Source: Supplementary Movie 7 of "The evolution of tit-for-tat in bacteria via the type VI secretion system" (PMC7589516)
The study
The authors combine computer models of bacterial competition with live imaging to study how bacteria use the type VI secretion system (T6SS), a contact-dependent weapon in which a contracting sheath drives a toxin-tipped needle into neighbouring cells.

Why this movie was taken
It is a comparison condition for mixtures with T6SS+ V. cholerae. Pseudomonas aeruginosa PAO1 tssB-mNeonGreen (green; T6SS functional) was mixed with Vibrio cholerae 2740-80 vipA-mCherry2 Δhcp1 Δhcp2 (mCherry, shown magenta; T6SS−) at 1:5 and spotted on an agarose pad, then kept 30 min at 30 °C before imaging. TssB and VipA are T6SS sheath subunits, so each tag reports that species' sheath protein. Phase contrast (grey), GFP and mCherry channels are merged. Two fields, labelled 1 and 2, play one after the other, not side by side. Each was imaged every 2 s for 5 min (printed clock in seconds). Field 39 × 26 µm; scale bar 5 µm.

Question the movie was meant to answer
What, if anything, does the sheath signal in P. aeruginosa do over 5 min beside V. cholerae that lack a working T6SS?

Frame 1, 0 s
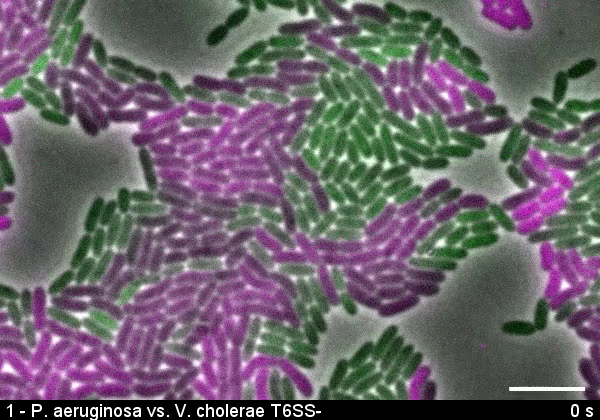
The system is a dense monolayer of two rod-shaped bacteria that can fight only by touch. In a T6SS, a sheath of TssB/TssC (VipA/VipB in V. cholerae) polymerises around a tube of Hcp on a membrane-anchored baseplate, then contracts within milliseconds to drive the tube and its toxin-tipped spike into a neighbour. ClpV then recycles the sheath subunits. A loaded sheath should therefore appear as a bright focus or rod, and unassembled subunits as an even cytoplasmic glow. In earlier work, P. aeruginosa fired its H1-T6SS mainly in retaliation, when a neighbour's hit triggered the TagQRST–PpkA phosphorylation cascade and positioned a new apparatus near the damage. Here V. cholerae lacks both Hcp copies and should be unable to strike, so the movie asks whether P. aeruginosa assembles sheaths when contacted but not attacked.

At 0 s the two species already lie in interlocking patches with long shared borders, so opportunity for contact is ample. TssB signal is mostly diffuse in P. aeruginosa, with no clear sheath or focus even along those borders. VipA is also diffuse; without Hcp1 and Hcp2, V. cholerae formed no VipA sheath in other work either (PMC7545191). VipA level differs between V. cholerae patches. The patches look clonal, but 30 min on the pad is too short for one cell to found a patch of tens of cells, so shared ancestry would have to predate plating. Cells of both species are intact rods, with no obvious rounding or lysis. One frame cannot exclude brief firing.

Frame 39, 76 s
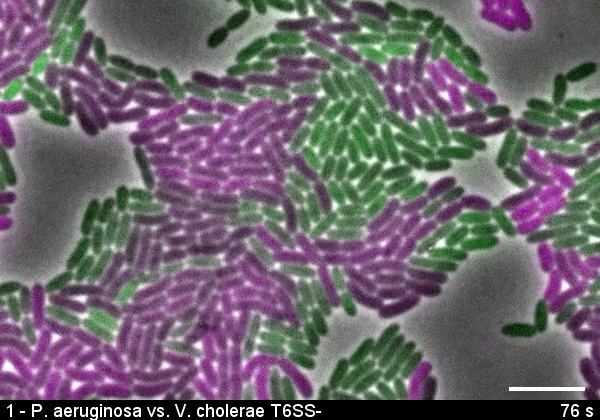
*P. aeruginosa* keeps its H1-T6SS idle through these 76 s, even where its cells press against *V. cholerae* along the shared borders. TssB stays spread through the cytoplasm, and no focus or rod grows, contracts and disperses. In the paper's matched mixture with T6SS+ *V. cholerae*, bright TssB foci typically last about 25–50 s, so comparable firing should have shown up here, though a very brief or faint assembly could be missed. The result fits the retaliation model: without Hcp-loaded strikes, contact alone probably does not trigger the TagQRST–PpkA pathway.

The neighbours show no obvious cost. *V. cholerae* remain rod-shaped, with no clear rounding or lysis. A small dark spot inside one packed patch was already there at 0 s and darkens slightly; it may be overlapping or tilted cells and is no evidence of a death. VipA dims modestly across its patches without forming structures, which suggests mCherry2 bleaching rather than protein loss. Growth is barely detectable, as expected over so short a time, but the layer is not rigid: a *P. aeruginosa* rod beside a small open area pivots by about 15°.

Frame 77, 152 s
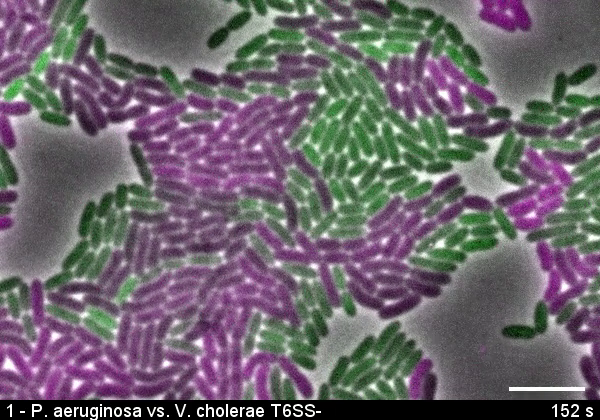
*P. aeruginosa* still holds fire. Through 152 s its TssB stays diffuse, both inside its own patches and where its cells lie against *V. cholerae*, and no focus or rod can be followed through assembly, contraction and dispersal. Quiet among kin is worth noting too: in dense *P. aeruginosa* monocultures, neighbouring cells can duel with the H1-T6SS, often started by a sister's H2-T6SS, though less in wild type than in Δ*retS* (PMC11323562). I see no such duel here. Doubling the quiet period strengthens the case that touch from an unarmed neighbour is not enough to start sheath building. Diffuse TssB shows the subunits are present, so the missing step is probably the activating signal, though this pairing alone cannot prove that.

*V. cholerae* pays no visible price: its rods keep their shape, and the dark spot in the packed patch persists without spreading or a cell collapsing beside it. One cell in a bridging chain has a slightly stronger patch of VipA, present from the start, that fades by about 114 s. It is too faint to call a sheath, and without Hcp a functional one is not expected. The further overall dimming of VipA still fits bleaching. The *P. aeruginosa* rod beside the small open area keeps pivoting, to about 27° from its start, so cells are still being pushed about.

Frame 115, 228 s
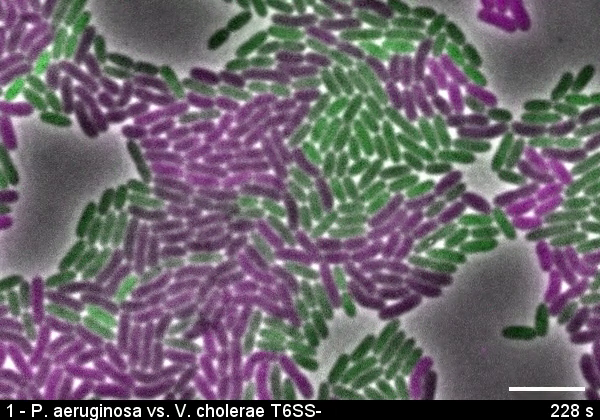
*P. aeruginosa* still shows no sheath cycle by 228 s. TssB remains diffuse in cells bordering *V. cholerae* and in those surrounded by kin, and no focus or rod lengthens, contracts and disperses. A tiny bright-and-dark point persists at a cell edge in one small *P. aeruginosa* patch beside *V. cholerae*. It looks like phase contrast from a gap or granule rather than TssB, so I do not count it as firing.

The clearest changes are mechanical. At the edge of an open area, two *P. aeruginosa* cells that had met at an angle since the start swing nearly parallel between about 156 and 164 s, then hold that arrangement. Growth cannot move cells that fast, so this is probably sudden release of a strained contact or a brief type IV pilus pull; the frames cannot separate these. More slowly, the end cell of a *V. cholerae* chain beside another gap turns by about 20° against its neighbour, opening a kink, as if the chain is buckling under pressure from both sides.

*V. cholerae* rods stay intact with diffuse VipA, showing no visible toxin damage. The longer silence remains consistent with retaliation needing an incoming hit, although slow intoxication or rare firing is not excluded.

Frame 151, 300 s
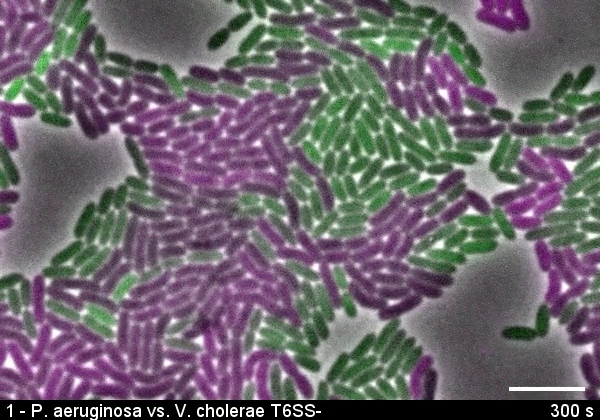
*P. aeruginosa* completes the 5 min in this field without a sheath cycle I can follow. From 228 to 300 s its TssB stays spread through the cytoplasm, both in cells pressed against *V. cholerae* and in cells deep among kin. Its H1-T6SS therefore appears to remain at rest with subunits in reserve. In the paper's matched mixture with T6SS+ *V. cholerae*, about 20 bright TssB foci come and go per field over the same 5 min, so the silence here goes with the missing hits. TagQRST–PpkA signalling itself is not reported, and rare or faint assemblies could still escape detection.

The tiny point at the *P. aeruginosa* cell edge stays put, unlike a sheath that contracts and is recycled, which supports leaving it uncounted. *V. cholerae* rods remain intact with diffuse VipA. The sheet keeps yielding mechanically: between about 282 and 288 s the *P. aeruginosa* rods at the tip of one patch shift abruptly, and the outermost comes to lie over the pole of a *V. cholerae* rod, a new contact that draws no sheath. The buckled *V. cholerae* chain folds about 10° further. Over the 5 min the sheet as a whole has crept by roughly one cell width relative to isolated cells. Neither species shows visible killing, though intoxication that does not lyse cells within minutes would not be seen.

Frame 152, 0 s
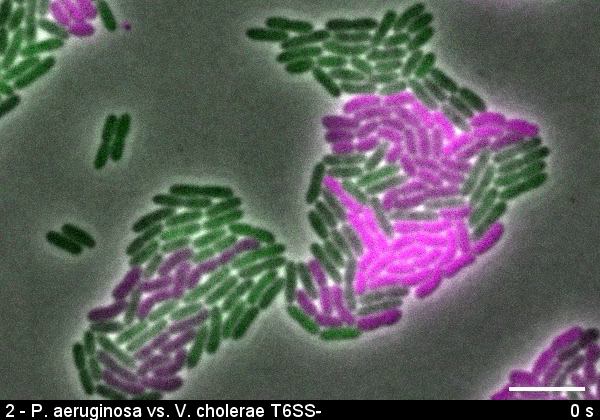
A second, separate community starts here, so the differences from the last frame are not changes over time. *P. aeruginosa* again begins with its H1-T6SS apparently at rest: TssB is diffuse, with no clear focus or rod, even in cells wedged between *V. cholerae* patches. Two isolated *P. aeruginosa* groups, touching no *V. cholerae*, offer a built-in comparison: one is a pair of rods, the other two long rods pinched in the middle, so about four cells late in division. Their TssB is just as unstructured. Contact has therefore not produced an obvious sheath response, although one frame cannot exclude brief firing.

*V. cholerae* forms compact patches, and one contains far more VipA than its neighbours, although neighbouring patches share the same illumination. Inherited expression is one explanation, but a bright patch of this size cannot have grown from one cell in 30 min on the pad, so its cells would have to have been related, and together, before plating. Overlapping glow blurs cell outlines there, so a small structure could be hidden. The resolvable rods look intact. A tiny round VipA-positive body beside one cluster could be a minicell or older debris; its origin predates the recording and is no evidence of T6SS killing.

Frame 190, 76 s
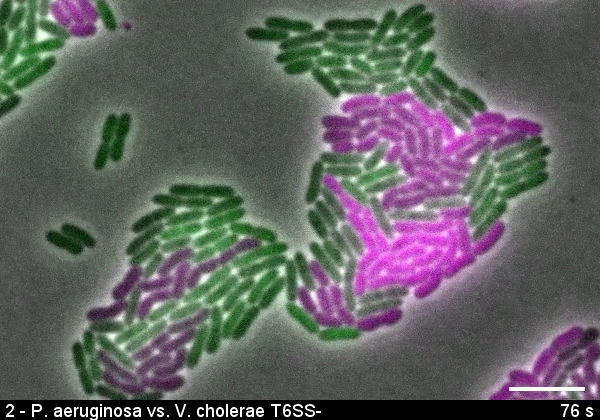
*P. aeruginosa* in this second community also stays at rest over its first 76 s. TssB remains diffuse in cells wedged between *V. cholerae* patches and in the isolated groups, with no focus or rod that I can follow through assembly, contraction and dispersal. A second community with long shared borders behaving like the first makes it less likely that the earlier silence was a local accident. It again fits a weapon that waits for an incoming hit, although a brief or faint assembly could be missed.

VipA dims across low- and high-expressing *V. cholerae* patches alike, whether or not they touch *P. aeruginosa*. That pattern points to bleaching rather than leakage from attacked cells. As the glow fades in the brightest patch, its individual rods become easier to resolve, and they look intact, with no obvious sheath. Neither species visibly lyses. Most borders barely shift, but in one small *V. cholerae* group flanked by *P. aeruginosa* the rods slide closer together, and a neighbouring *P. aeruginosa* rod is squeezed about 0.7 µm toward open space, mostly between about 48 and 72 s. Jostling of this kind changes contacts without drawing a sheath.

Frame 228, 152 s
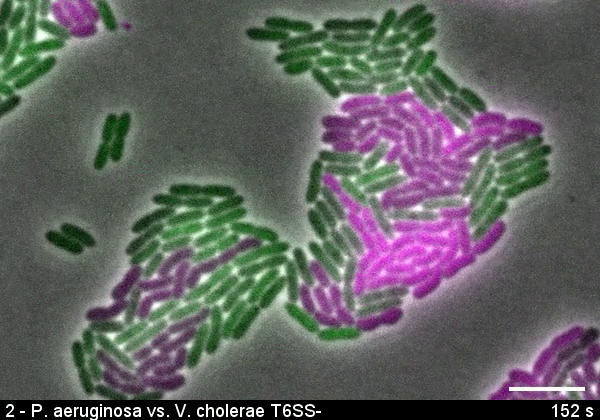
*P. aeruginosa* remains at rest through 152 s in this second community. TssB stays diffuse, and I can follow no focus or rod through assembly, contraction and dispersal. The most informative cells are the short files squeezed between *V. cholerae* patches, with enemy contact on both flanks. They stay as unstructured as the isolated groups, so even extensive contact does not visibly recruit sheath subunits. These files look greyer than other *P. aeruginosa*, but glow from the VipA-rich patch overlaps them, so this is not evidence of TssB loss. A few cells are steadily brighter in TssB along their whole length, which suggests differences in subunit level rather than firing.

*V. cholerae* shows no visible damage. VipA continues to fade gradually, consistent with bleaching, and the rods exposed in the brightest patch are intact, with no obvious sheath. Apart from the small group that is still rearranging as the *P. aeruginosa* rod beside it edges outward, cells keep their neighbours and borders. Most of the contacts being tested are therefore long-lasting ones, although rare or faint firing remains possible.

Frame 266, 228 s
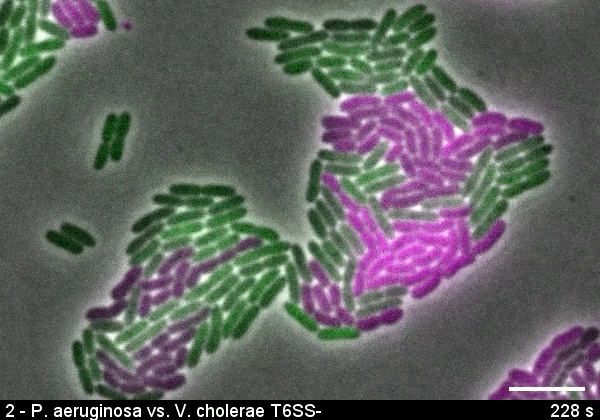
*P. aeruginosa* still does not visibly fire through 228 s in this second community. TssB stays diffuse, and I can follow no focus or rod through assembly and dispersal. The small group enclosed by *V. cholerae* on several sides is a useful test: two of its cells hold more TssB than their neighbours, yet that signal stays spread along the cell and steady. A larger subunit pool together with enemy contact is therefore not visibly enough to start a sheath, which fits a missing activating signal, although the pathway itself is not reported here.

*V. cholerae* make the one abrupt move: between about 222 and 228 s, two rods joined end to end in a bent chain between *P. aeruginosa* rows snap into a new arrangement, closing the gap inside the bend and opening another on its far side. Both rods stay intact and keep their VipA, so this is probably stored growth pressure, or a late separation of sisters, giving way rather than a T6SS injury. No TssB focus precedes it next door. In earlier competition work, about 100-fold fewer T6SS+ than T6SS− *V. cholerae* survived with *P. aeruginosa*, dependent on H1-T6SS (PMC11323562); this calm border is consistent with that, though minutes are too short to measure survival. VipA dims only slightly further, still probably bleaching, and shows no sheath. Rare or faint firing remains possible.

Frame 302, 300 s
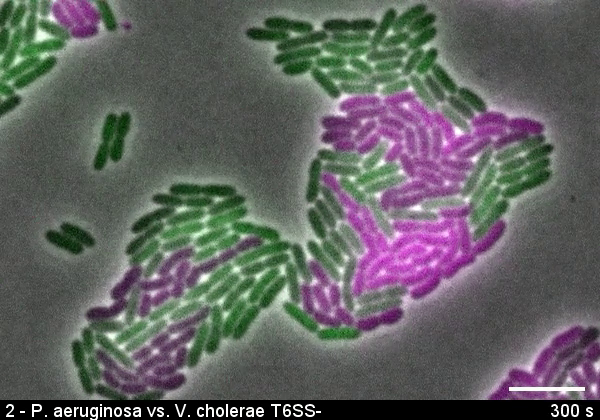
*P. aeruginosa* ends the 5 min in this second community as it began, with no sheath cycle I can follow. From 228 to 300 s TssB stays spread through cells enclosed by *V. cholerae*, cells packed among kin and the isolated groups alike. Two separate communities thus give the same answer: beside an unarmed competitor, the H1-T6SS subunits mostly remain unassembled. Holding fire probably spares *P. aeruginosa* the cost of losing Hcp and effectors with each shot and of the ATP that ClpV spends recycling sheaths.

*V. cholerae* rods keep their shape, VipA stays diffuse, and no cell visibly lyses. The two main mixed clusters have expanded by only about 1–2% in area over the 5 min, so growth is slow and most contacts persist. The silence fits retaliation. The paper's matched mixture supplies the comparison: beside T6SS+ *V. cholerae*, the same tagged *P. aeruginosa* strain makes about 20 bright TssB foci per field in 5 min. It can therefore fire under similar conditions, although these particular cells were never tested, and faint or rare firing here remains possible.

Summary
A T6SS sheath polymerises around an Hcp tube, contracts to drive a toxin-tipped spike into a touching neighbour, and is then recycled. In other work, *P. aeruginosa* builds its H1-T6SS mainly where an incoming hit triggers TagQRST–PpkA signalling. *V. cholerae* without Hcp cannot deliver that hit.

In the first community, *P. aeruginosa* kept TssB diffuse from 0 to 300 s along its long shared borders with *V. cholerae*. The second community behaved the same way from 0 to 300 s: TssB stayed unstructured in files enclosed by *V. cholerae*, among kin and in the isolated groups.

*V. cholerae* kept VipA diffuse, with strong differences between patches. VipA faded in every patch, including those not touching *P. aeruginosa*, probably from bleaching. The visible events were mechanical. In the first community two *P. aeruginosa* cells swung nearly parallel at about 156–164 s, the rods at one patch tip slipped at 282–288 s, and a *V. cholerae* chain slowly buckled. In the second, an end-to-end *V. cholerae* pair snapped into a new arrangement at 222–228 s. I saw no clear lysis in either species.

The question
TssB does nothing that I can recognise as T6SS activity: it stays diffuse, with no focus or rod followed through assembly, contraction and dispersal in either community, most usefully where *P. aeruginosa* is enclosed by *V. cholerae* in the second.

The comparison with the paper's T6SS+ *V. cholerae* mixture makes this silence meaningful. There the same tagged *P. aeruginosa* strain makes about 20 bright TssB foci per field in 5 min, typically lasting about 25–50 s. The movie pair therefore answers clearly for firing of that kind, and only partly for very brief or faint assemblies. It supports retaliation, but does not show the signalling that keeps *P. aeruginosa* quiet.

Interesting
1. *V. cholerae* patches differ strongly in VipA, while cells within a patch are similar. This could reflect inherited expression states or tag-copy or promoter mutations, but patches of tens of cells cannot have grown from single cells in 30 min on the pad, so related cells must have been plated together or grown longer. I am confident of the difference, but not of its cause. Tracking lineages from single cells with a constitutive reporter, then regrowing and sequencing bright and dim isolates, would separate these.

2. Some *P. aeruginosa* hold more TssB along their whole length, without structures. Reserve size may vary separately from firing, perhaps affecting how fast a cell can retaliate. I am fairly sure of the variation; the function is a guess. Measure TssB per cell, then add T6SS+ attackers and time the first sheath.

3. Cells of both species sit still for minutes and then rearrange within about 8 s, without any TssB focus beside them. Growth pressure stored in strained contacts, sister separation or a pilus pull could each do this. I am confident of the jumps, not of the cause. Pilus-deficient strains, and pads that halt growth, would separate these.

